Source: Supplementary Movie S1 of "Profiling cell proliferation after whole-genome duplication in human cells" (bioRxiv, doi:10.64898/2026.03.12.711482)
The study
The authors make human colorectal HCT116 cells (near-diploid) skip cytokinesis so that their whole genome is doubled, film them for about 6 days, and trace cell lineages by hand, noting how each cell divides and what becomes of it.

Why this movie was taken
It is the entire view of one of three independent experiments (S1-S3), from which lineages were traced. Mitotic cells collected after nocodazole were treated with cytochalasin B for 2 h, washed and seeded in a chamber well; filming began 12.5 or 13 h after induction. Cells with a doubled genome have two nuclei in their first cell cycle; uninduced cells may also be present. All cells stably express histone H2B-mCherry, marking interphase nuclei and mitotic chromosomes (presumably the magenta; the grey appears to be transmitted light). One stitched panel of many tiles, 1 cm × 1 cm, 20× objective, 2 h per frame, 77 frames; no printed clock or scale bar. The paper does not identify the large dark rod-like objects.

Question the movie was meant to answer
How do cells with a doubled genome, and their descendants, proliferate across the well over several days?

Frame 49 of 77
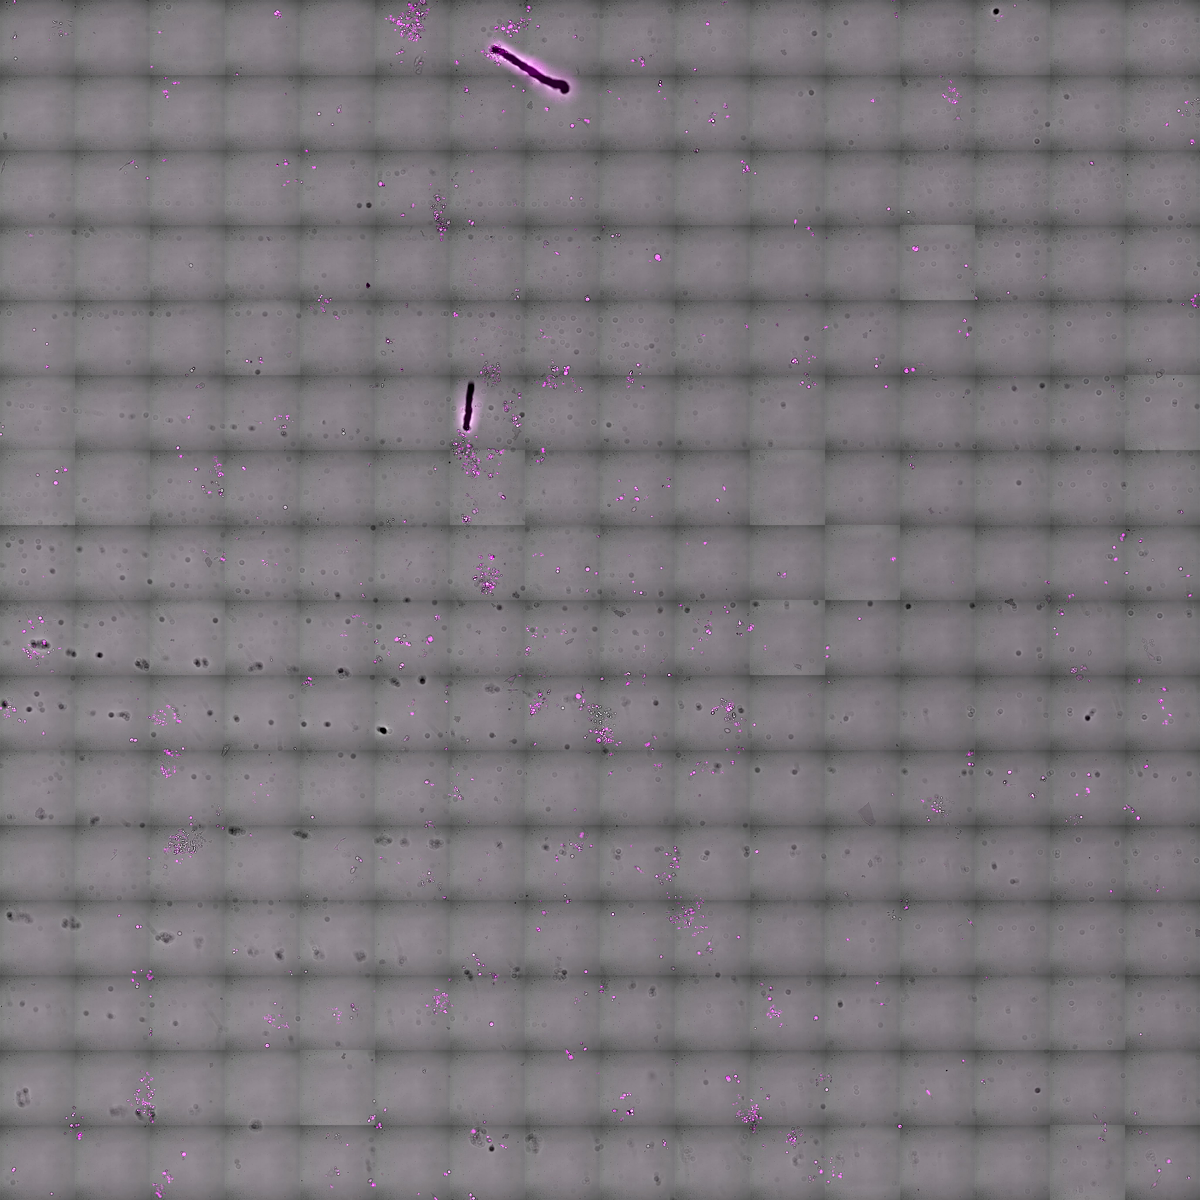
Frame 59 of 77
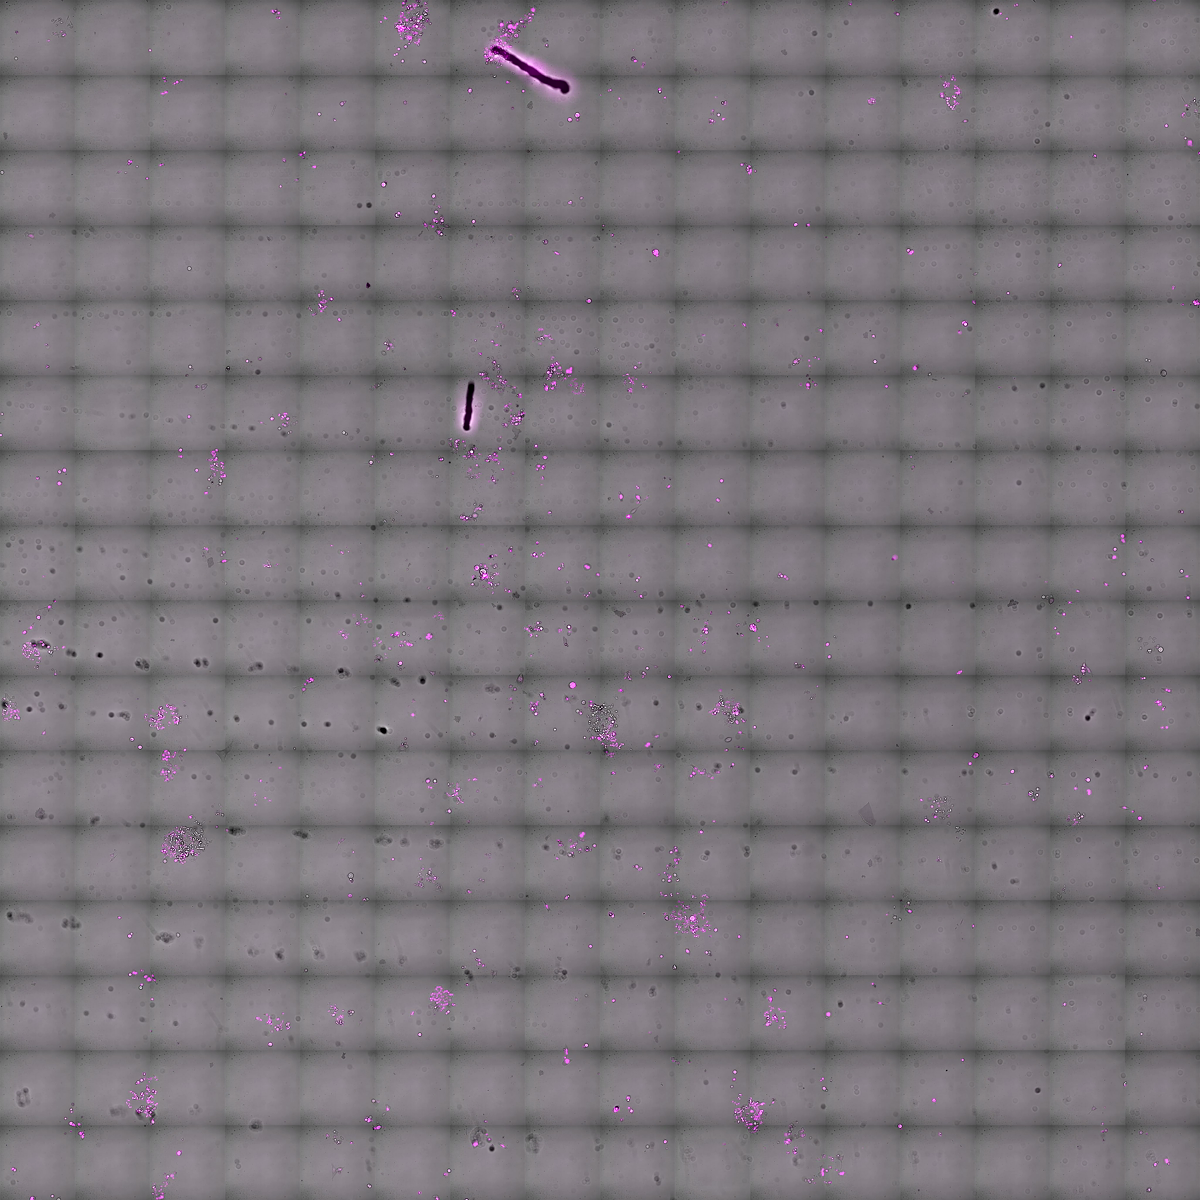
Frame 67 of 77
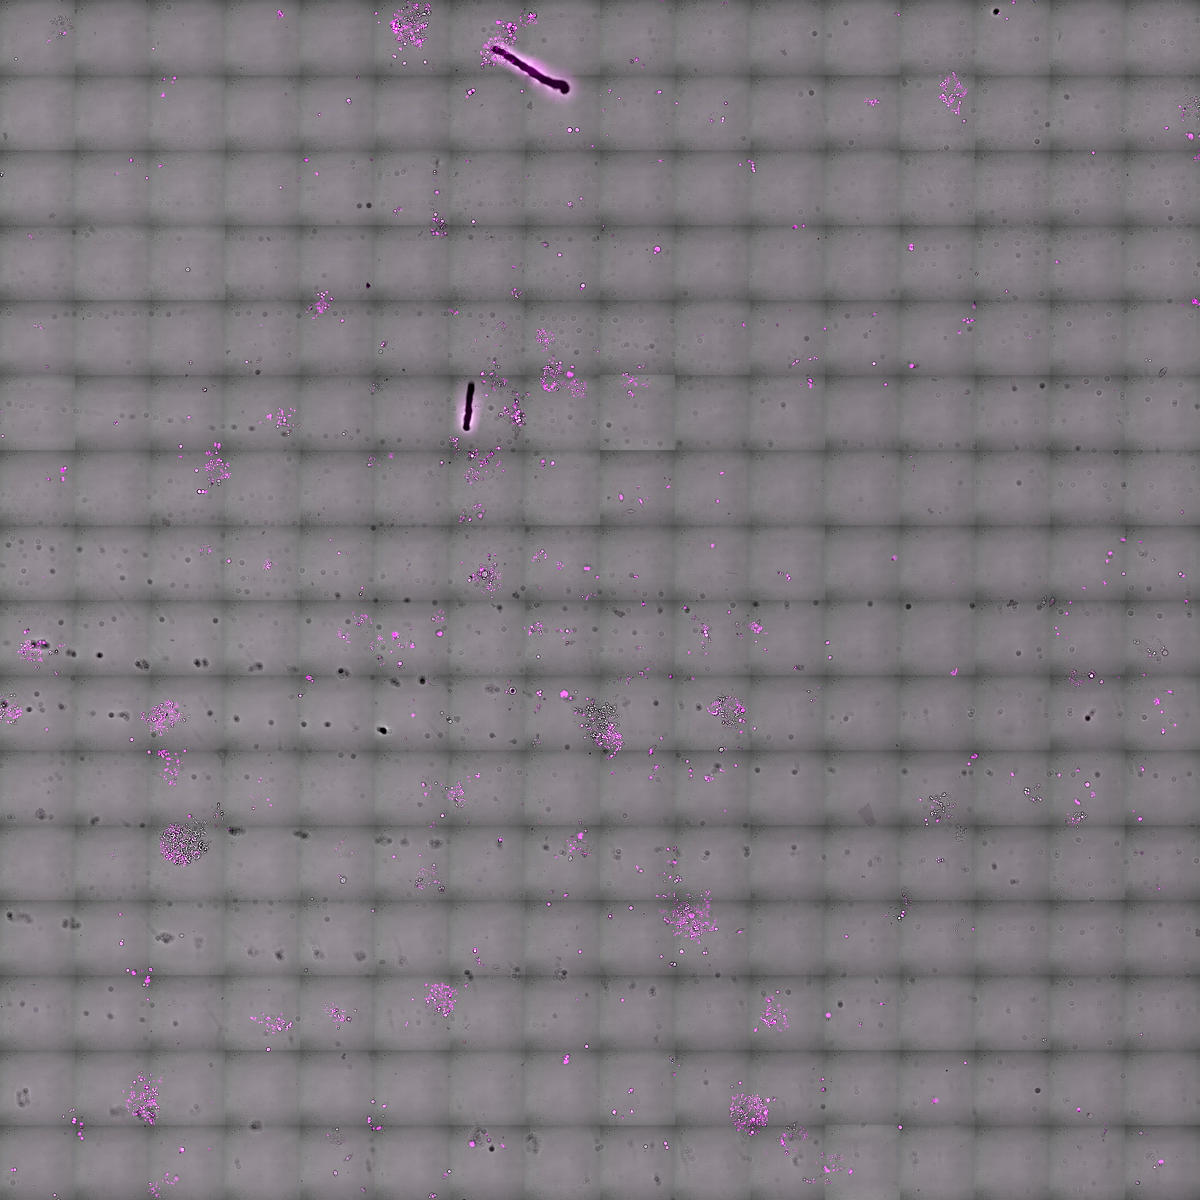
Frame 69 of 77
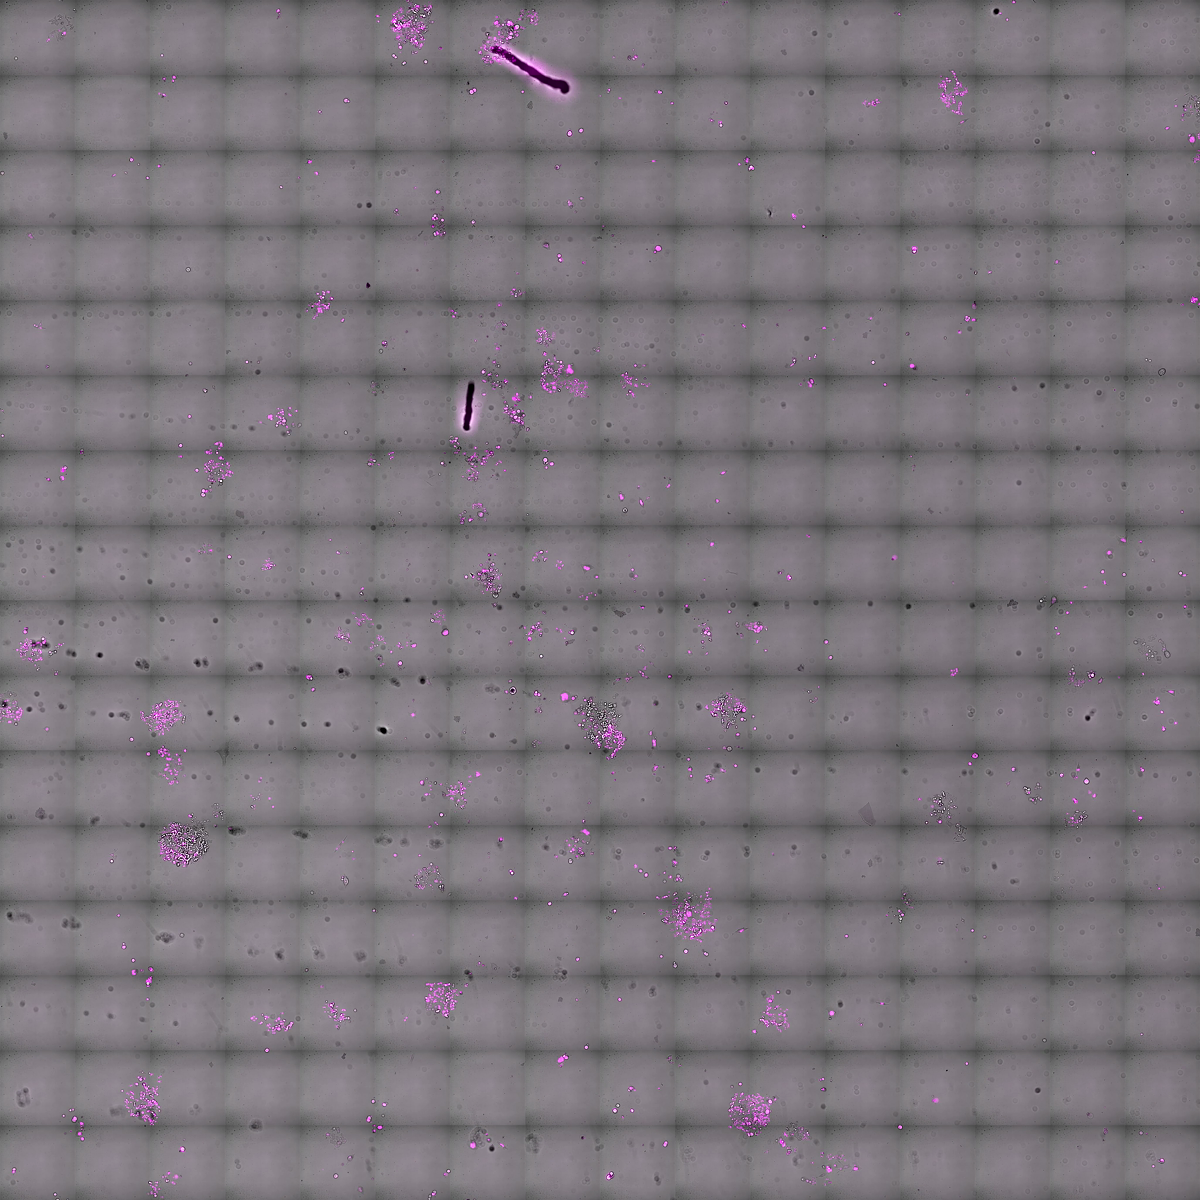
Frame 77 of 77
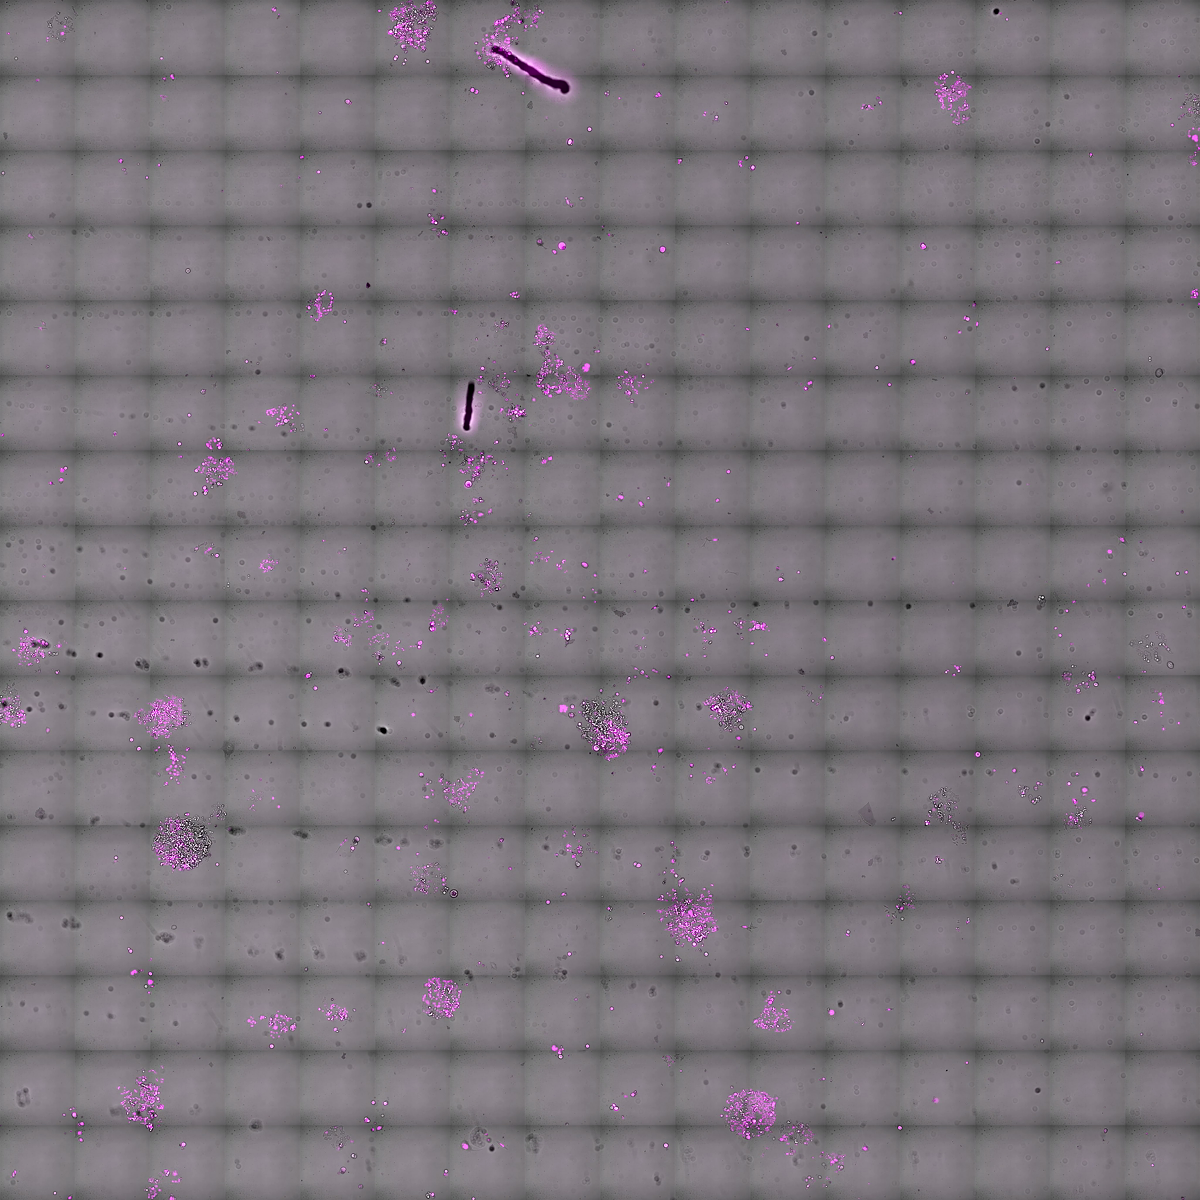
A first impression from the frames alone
Reporter-negative cells form a growing, coherent sector beside a reporter-positive sector. Seen: a patch of refractile cells with little H2B-mCherry lies against a bright H2B-positive cluster. Both enlarge over about 56 h (the patch roughly triples), and the two stay largely separate instead of intermixing. Dying cells would not accumulate in place this way. Inference: one heritable loss of reporter expression early in a family would give a clean sector, because HCT116 daughters adhere and stay near their sisters. After genome doubling, loss of the chromosome carrying the transgene is a plausible route. Epigenetic silencing, or a neighbouring founder that never expressed the reporter, would look the same. The group was rearranging around frames 40-44, so passive arrival of an unlabelled founder is also possible.

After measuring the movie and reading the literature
Two cell families collide; one shows no label
In one colony that looked like a single family in which half the cells had lost their fluorescent histone, the pale half was already unlabelled in all ten frames sampled from early filming onward, and the main labelled half came from a different starting cell about 0.2 mm away.

After six days one colony below the middle of the well has two halves: an upper half with almost no red histone and a lower-right half of brightly labelled cells. The first reader asked whether half of one family had lost its label, perhaps by losing a chromosome after genome doubling.

The two halves are real. Magenta is clustered beyond chance in 4 of 4 frames tested (Moran's I 0.31-0.59, permutation p <= 0.0035), though the border is partly mixed by the end. The pale half grows 1.8- to 2.6-fold, not threefold; the bright half grows about 3.5-fold. Repeated rounding and division show that the pale family is alive.

Following this one colony backwards removes most of the interest. The lower bright cluster comes from a cell that is labelled in frame 1 and lies about 200 micrometres from the pale cells. The pale family is already there as one or two unlabelled cells in frames 2-3 and about four by frames 8-10. In 10 of 10 samples from frame 3 to 36 it shows no signal, while labelled families nearby rise overall (0 to 76; 33, dipping to 16, then 44). A second labelled family, first in contact with the pale one, crawls left and then wedges in at frames 37-45: the rearrangement the first reader noticed. The colony is a merger of at least two founders and probably three.

Evidence against this reading should be stated. The second labelled founder touches the pale cells in frames 1-5, reads zero itself at frame 3, and shows an ambiguous picture at frame 4. Pale cells also lie beside labelled ones early in 3 of 3 other S1 groups viewed, none of them back-traced. Shared parentage of those two families at or before the first frames is therefore not excluded (about 13%). Another group looks dim rather than empty, so "unlabelled" means below the display floor.

One small pale family was seen in S2 and none confirmed in S3. The cause is untested. The published paper says a single clonal line was used, so silencing or loss in culture is plausible; both routes to dark cells are known in other lines.

The parts of the source paper read do not mention unlabelled cells. Figures 1-4 and page 1 of the five-page tree supplement show labelled examples, plots or trees only; supplement pages 2-5 were not opened. The practical lesson is small: this end-point colony is a mixture, and the authors' tracing through time should guard against such cases.

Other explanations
1. One founder, with heritable loss of the reporter giving both sectors. For the lower bright cluster: contradicted, since 1 of 1 back-trace leads to its own labelled founder. For the left positive family and the pale family: not excluded (about 13%). For: contact at frames 1-5, the ambiguous frame 4, and pale beside labelled cells in 3 of 3 other groups viewed. Against: no division giving one labelled and one unlabelled daughter is resolved, the pale cell is already separate in frame 2, and a stable histone should dilute over several divisions (established knowledge).
2. Dim rather than label-free cells, below the display floor: not excluded and compatible with the main explanation. One S1 group (x1147 y643) starts with a magenta spot and faint cells and ends mostly pale, which could be dim expression or dilution within a family; not traced.
3. Debris or dying cells: under 2%; repeated rounding, division and area growth are seen.
4. Focus or piling up hiding the label: about 2%; flat single cells at frames 8-20 lack magenta while neighbours in the same tiles show it.
5. Passive arrival of an unlabelled founder at frames 40-44: rejected; pale cells are there from frames 2-3. What joins then is the left positive family.

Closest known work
Nearest: PMC1175082 (opened, keyword passages): transgenes in cultured CHO cells are often silenced or vary widely after integration. Same kind: absent expression in transfected lines. Differs: no imaging, lineages or colonies. PMC3671967 (opened, keyword passages): human HT1080 cells become non-fluorescent when an EGFP-bearing artificial chromosome is lost, about 1% per division, with fluorescence persisting for days. Same: the route the first reader proposed. Differs: artificial chromosome, no genome doubling, flow cytometry. PMC13267767 (opened, keyword passages): published version of this study; nothing found on unlabelled cells. PMC2408727 and PMC7401084: seen in search only, not opened. What is left as new: only that one colony in this movie is a merger containing a pale family.

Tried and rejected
Whole-frame texture-and-colour segmentation over-called tile seams in S2 and S3; a stricter version was used and the main candidates checked by eye. Area fractions before about frame 45 in a check are contaminated by neighbouring families and seams and were not used for growth. Tripling of the pale patch failed at 4 of 4 threshold settings. Absence of label in frame 1 alone was rejected as evidence, because a founder that later becomes bright also reads zero early. Arrival of unlabelled cells at frames 40-44 was rejected. A claim that both labelled families brighten steadily was narrowed: the lower one first dips (33 to 16) and then rises.

